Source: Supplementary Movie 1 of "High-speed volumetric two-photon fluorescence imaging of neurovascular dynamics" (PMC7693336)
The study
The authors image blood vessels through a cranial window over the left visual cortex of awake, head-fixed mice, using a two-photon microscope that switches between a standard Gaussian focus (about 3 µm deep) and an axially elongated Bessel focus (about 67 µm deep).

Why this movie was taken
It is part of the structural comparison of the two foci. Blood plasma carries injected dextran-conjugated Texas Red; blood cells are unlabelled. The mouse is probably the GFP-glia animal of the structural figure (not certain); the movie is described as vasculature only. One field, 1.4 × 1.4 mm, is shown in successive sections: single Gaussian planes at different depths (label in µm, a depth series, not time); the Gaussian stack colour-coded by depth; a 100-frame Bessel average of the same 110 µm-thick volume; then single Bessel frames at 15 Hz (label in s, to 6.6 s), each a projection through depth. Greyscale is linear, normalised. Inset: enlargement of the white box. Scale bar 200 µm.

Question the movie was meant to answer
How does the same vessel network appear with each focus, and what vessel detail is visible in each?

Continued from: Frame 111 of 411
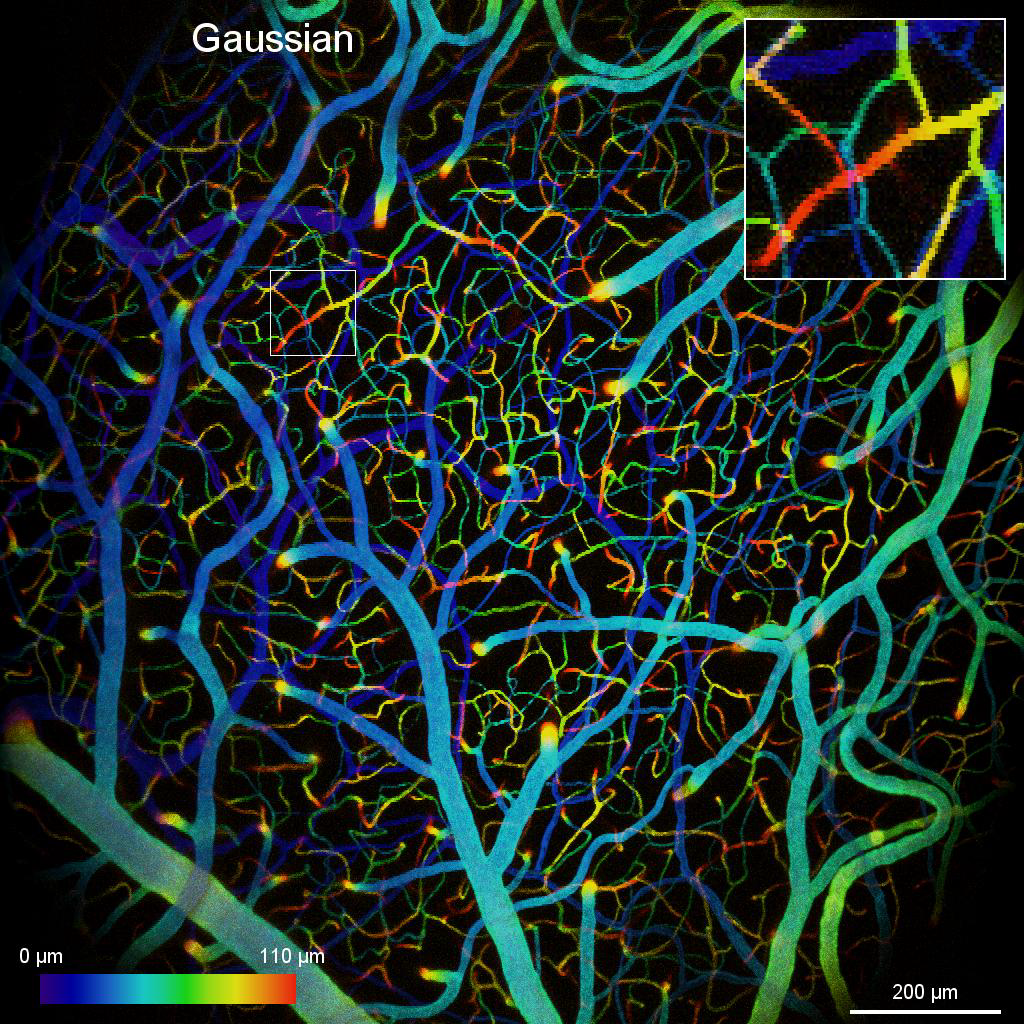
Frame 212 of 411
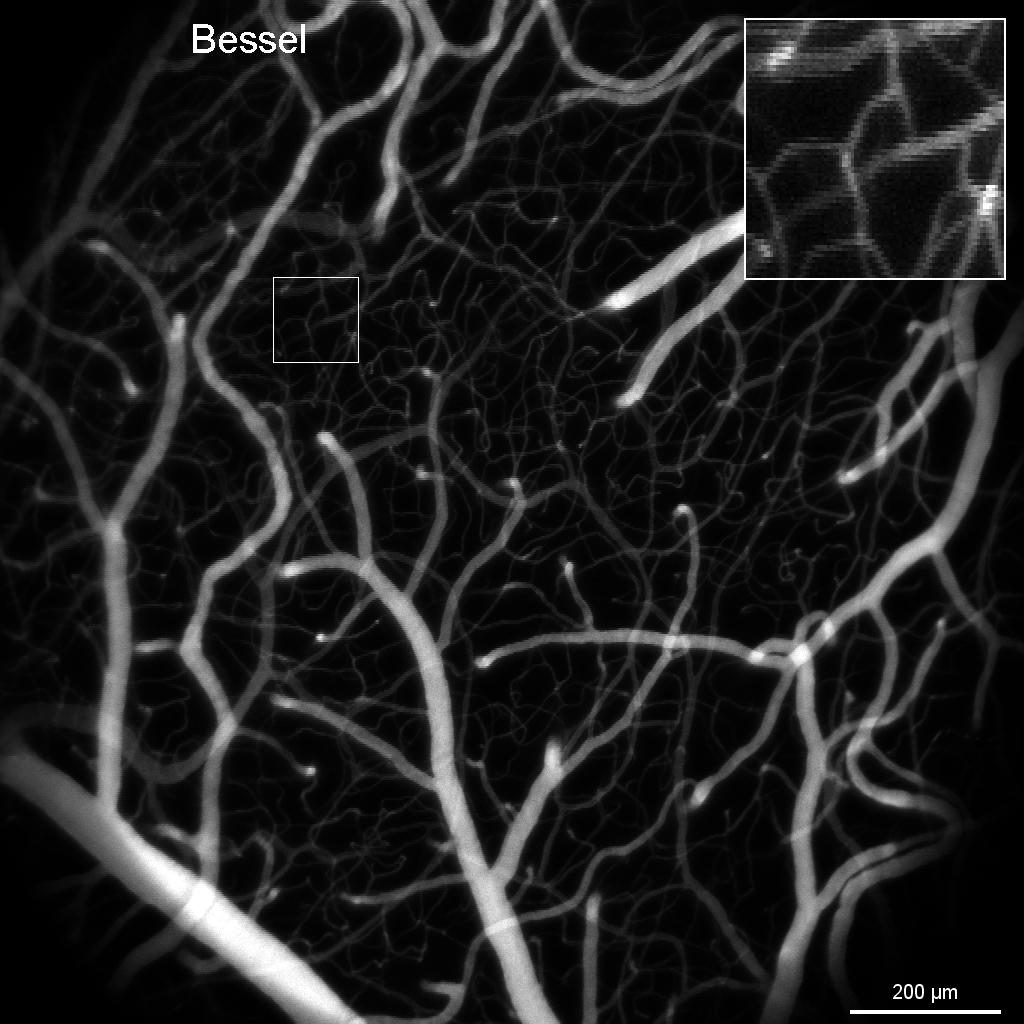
The shallow mesh, pial trees and upper capillaries now appear together as one connected circulation, because the elongated focus sums plasma through depth. Nothing in perfusion has changed. Wide trunks dominate because each holds a thick plasma column, whereas a capillary adds little and looks dim, so brightness here mostly reports plasma path length and focus strength.

Many penetrating tips end brightly, as expected where a lumen turns to run along the focus. The crossing of the V's second arm and the straighter branch is also bright; the depth series showed two stacked lumens there, so a bright spot alone does not prove a junction.

In the inset, the forked upper capillary still joins the wider vessel, but that vessel's deepest end fades and the shallower capillary seems to meet it. The focus probably samples the bottom of the volume weakly. Averaging 100 frames also blends out passing blood cells, leaving flow direction and artery–vein identity untested until the single frames.

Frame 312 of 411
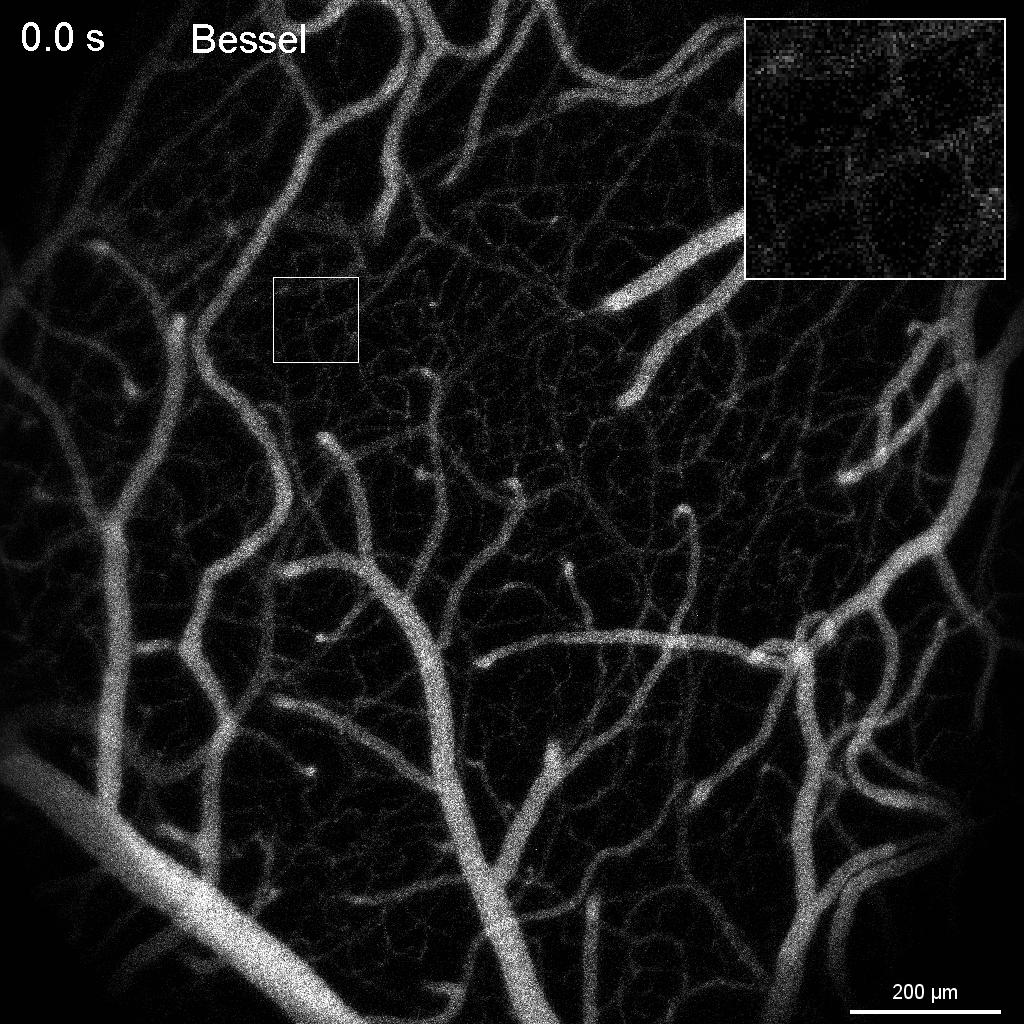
The circulation is now sampled at one moment, about 67 ms long if the scan fills the 15 Hz frame interval, so from here differences can reflect time rather than depth. The pial trees, paired branches and bright penetrating tips keep their positions, and no leak is obvious. Calibre differs slightly by vessel type: the side trunk, its straight branch and the S-shaped trunk are each about 3–5% wider than their average, while the V tree, the paired branches and the straight tributary of the widest trunk match theirs as a group. One frame is too noisy to settle this, but the suspected arteries may be a little more relaxed here than on average.

Wide vessels remain continuous because each holds a long plasma path. Capillaries hold so little dye that many break into grains, and in the inset only the wider vessel, traces of the forked capillary and the bright spot at the edge remain recognisable. This is mostly photon noise without averaging, not lost perfusion.

Passing blood cells probably add dark gaps. At the mean capillary speed of about 0.7 mm/s in awake mouse cortex [PMC6636997], a cell moves nearly 50 µm between frames, so a given gap could not be matched reliably from one frame to the next, and flow direction remains unresolved.

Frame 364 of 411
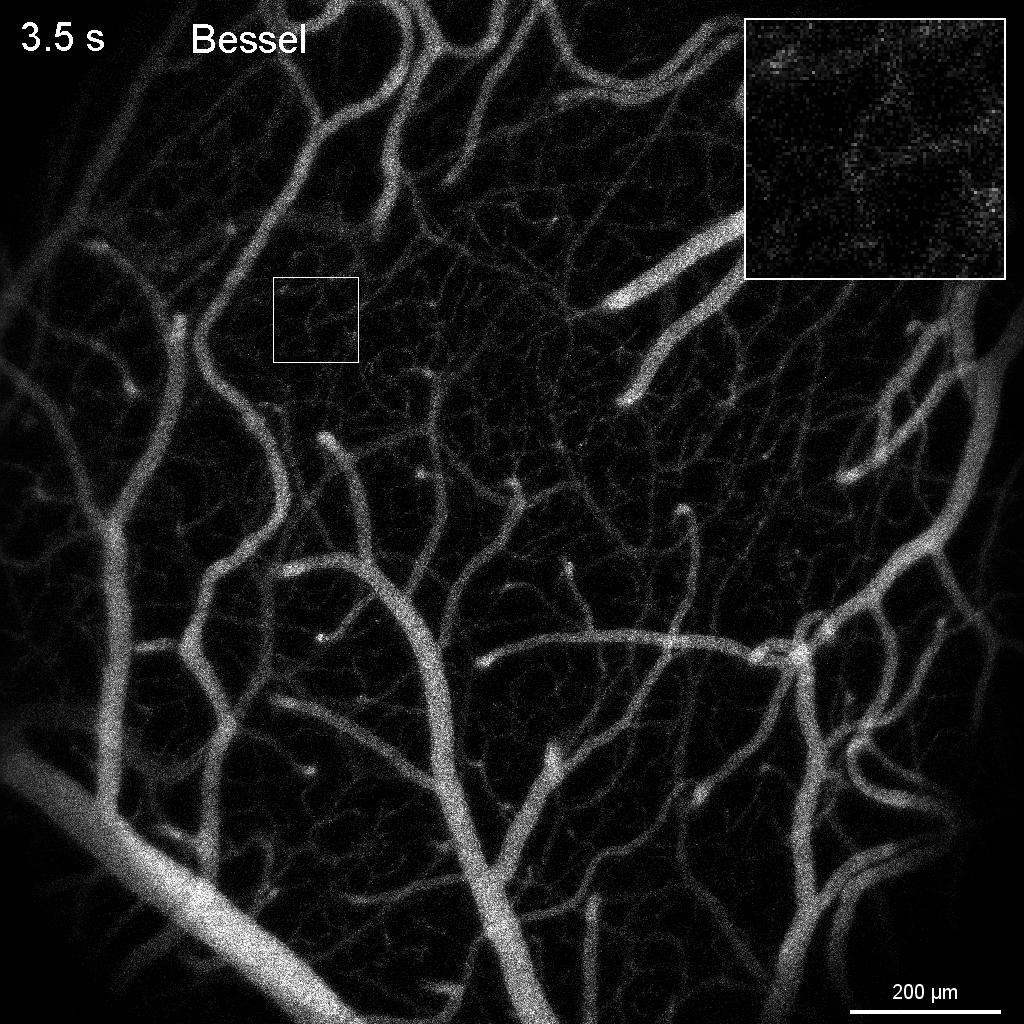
The suspected arteries constrict slightly while the rest of the pial circulation holds its calibre. Over 3.5 s the side trunk, its straight branch and the S-shaped trunk each narrow by about 4–5%, mostly 0.5–1.5 µm in lumens 13–29 µm wide. The V tree, the paired branches, the straight tributary of the widest trunk and the trunk beneath the side fork together change by less than 1%. The narrowing is too small to catch by eye, but it appears at several places along each path.

Smooth muscle contraction is the likely cause. In mouse cortex, pial arterioles fluctuate spontaneously while venules barely change [PMC12096159]. The vessels that narrow include those that cross over their neighbours, so calibre now independently supports arteries above veins, though flow direction is still unseen.

Capillaries change only in their grain. In the inset the forked capillary gains and loses pieces, and small penetrating tips flicker about as much as expected from noise, with most varying no more than plasma in a wide trunk. Photon noise therefore explains most of it. Sideways movement in these frames stays within about 0.5 µm, so brain motion adds little. Blood is probably flowing, but cells move too far between frames to be followed, and no dye spreads into the tissue.

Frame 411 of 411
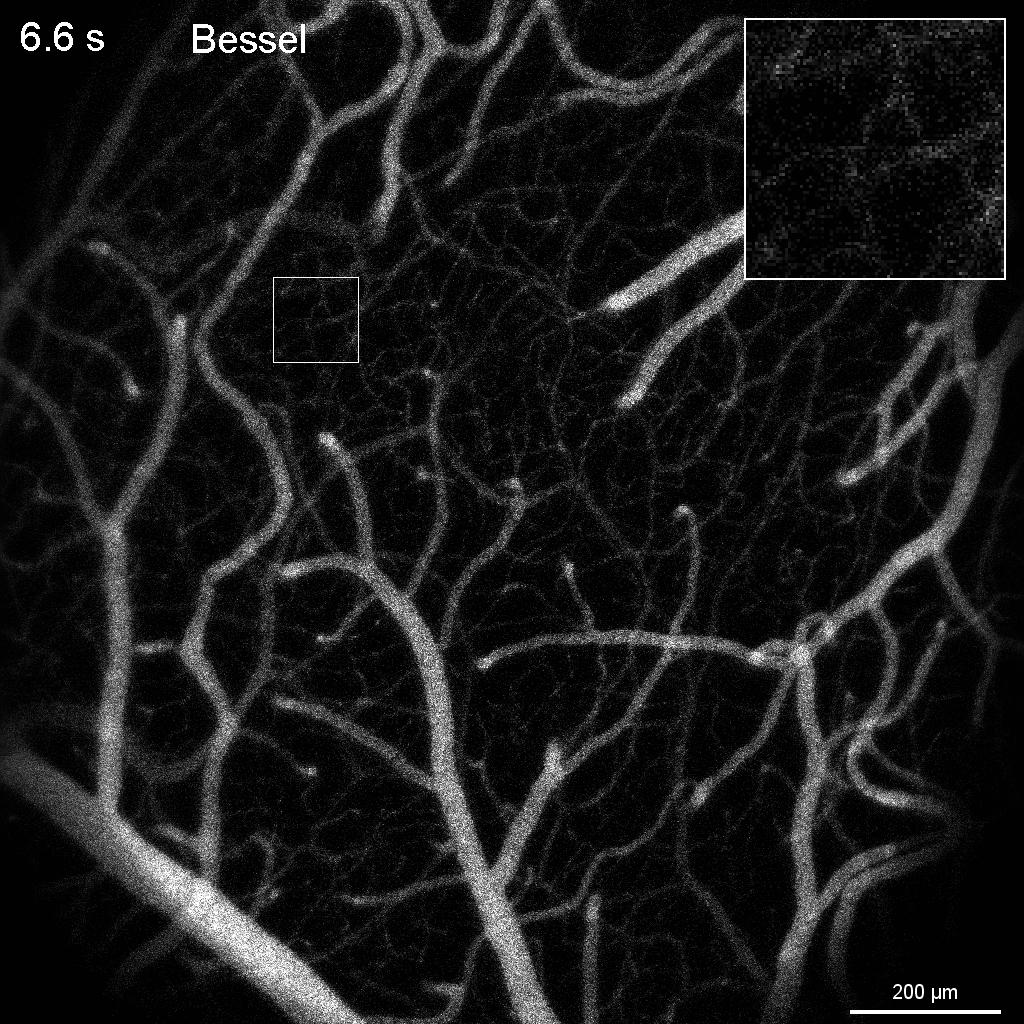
The suspected arteries stop narrowing and partly relax. The straight branch and the S-shaped trunk are narrowest at about 3–5 s and regain roughly half of the lost width by 6.6 s, while the side trunk upstream of the straight branch recovers little. The V tree, paired branches and other suspected veins stay within about 1% of their starting calibre. Vasomotion in mouse pial arterioles typically peaks at 0.04–0.13 Hz, or one cycle in about 8–25 s [PMC12096159], so this run probably catches part of one cycle, with smooth muscle tightening and then easing. Whether arousal, movement or intrinsic rhythm drove it cannot be told here.

No dye halo forms and the tissue beside the wide vessels does not steadily brighten, so any leak is too slow to show in 6.6 s. Capillaries change only in grain. In the inset, a small arch and the diagonal vessel are recognisable now, yet they come and go between frames, mostly as photon noise; passing blood cells may contribute.

Across the movie, thin planes resolved where capillaries join and vessels dive, while the elongated focus held the connected network in every frame and was fast enough to follow arterial calibre. Flow direction remains unresolved, so artery and vein labels rest on layering and calibre changes.

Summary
Surface vessels in this awake mouse supply and drain visual cortex through steep penetrating vessels and a branching capillary bed, all traced by plasma dextran. For frames 1–110, change means depth (0–109 µm), not time. A shallow, looping, probably meningeal mesh dominates at 0–20 µm. Pial trees sharpen at about 20–60 µm, and their branch tips then persist as compact plasma spots where vessels dive into cortex. Capillaries dominate the centre from about 50 µm, some joining penetrating vessels along their descent. The depth-coded stack (frame 111) assembles these layers, which follow a sloping surface.

The elongated focus shows them together, first as an average (frame 212) and then from 0 to 6.6 s (frames 312–411). During those seconds the suspected arteries (the side trunk, its straight branch and the S-shaped trunk) narrow by about 4–5% over 3–5 s; the last two then regain about half of it. The V tree and other suspected veins stay within about 1%. No leak shows in this time. Blood is probably moving, but these frames cannot separate passing cells from noise, so flow direction is unresolved and artery and vein labels remain probable.

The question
The movie answers this clearly for network structure and partly for fine detail. Gaussian planes resolve thin slices: pial trees at 28 µm (frame 29), then capillaries and penetrating cross-sections at 53 µm (frame 54), but each holds only fragments. The stack gives depth and separates crossings from junctions (frame 111). The Bessel average shows trees, tips and many capillaries at once (frame 212), without depth. It matches the mean of the 100 single frames that follow, so the contrast between them shows what averaging adds. Single Bessel frames keep larger vessels continuous, well enough to follow calibre changes of a few per cent along a segment, while capillaries become grainy and intermittent, mostly from photon noise (frames 312–411). The brightest mesh vessel at 0 µm (frame 1) is only a faint smear by frame 411, so the volume's edges are weakly sampled. Capillary detection was not quantified.

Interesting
1. Calibre separates two vessel classes without any artery marker. Three long paths narrow together by about 1 µm while neighbouring trees do not, and the narrowing vessels include ones that cross over the others. In a companion one-minute movie of another field, vessels of about 21–27 µm likewise varied by about 19–28%, and three larger trunks by 1–2%. Confidence is moderate to high that the first group is arterial. Faint lengthwise bands in the side trunk at 53 µm (frame 54) could suggest unmixed venous streams, but its narrowing argues against that. Line scans, a smooth-muscle reporter or an artery-specific dye would settle it.

2. The shallow mesh forms loops above the pial trees, and I found no definite join between them. It may be dural, with a separate supply and drainage. The layering is clear, but dural origin is only plausible. Second-harmonic imaging of dural collagen, with tracing to feeding vessels, would test it. So might behaviour: in awake mice most dural vessels constrict during locomotion while pial vessels dilate [PMC4181491].

3. Some surface branches send vessels down mid-course, and capillaries seem to join several penetrating vessels just below the surface (47–72 µm). The vessel diving from the V's second arm meets different capillaries at about 71 and 100 µm. Superficial cortex may therefore exchange blood through many short routes. Confidence is fairly high for the dives and moderate for the joins. Finer stacks, single-vessel occlusion and red-cell tracking would show which routes carry flow.

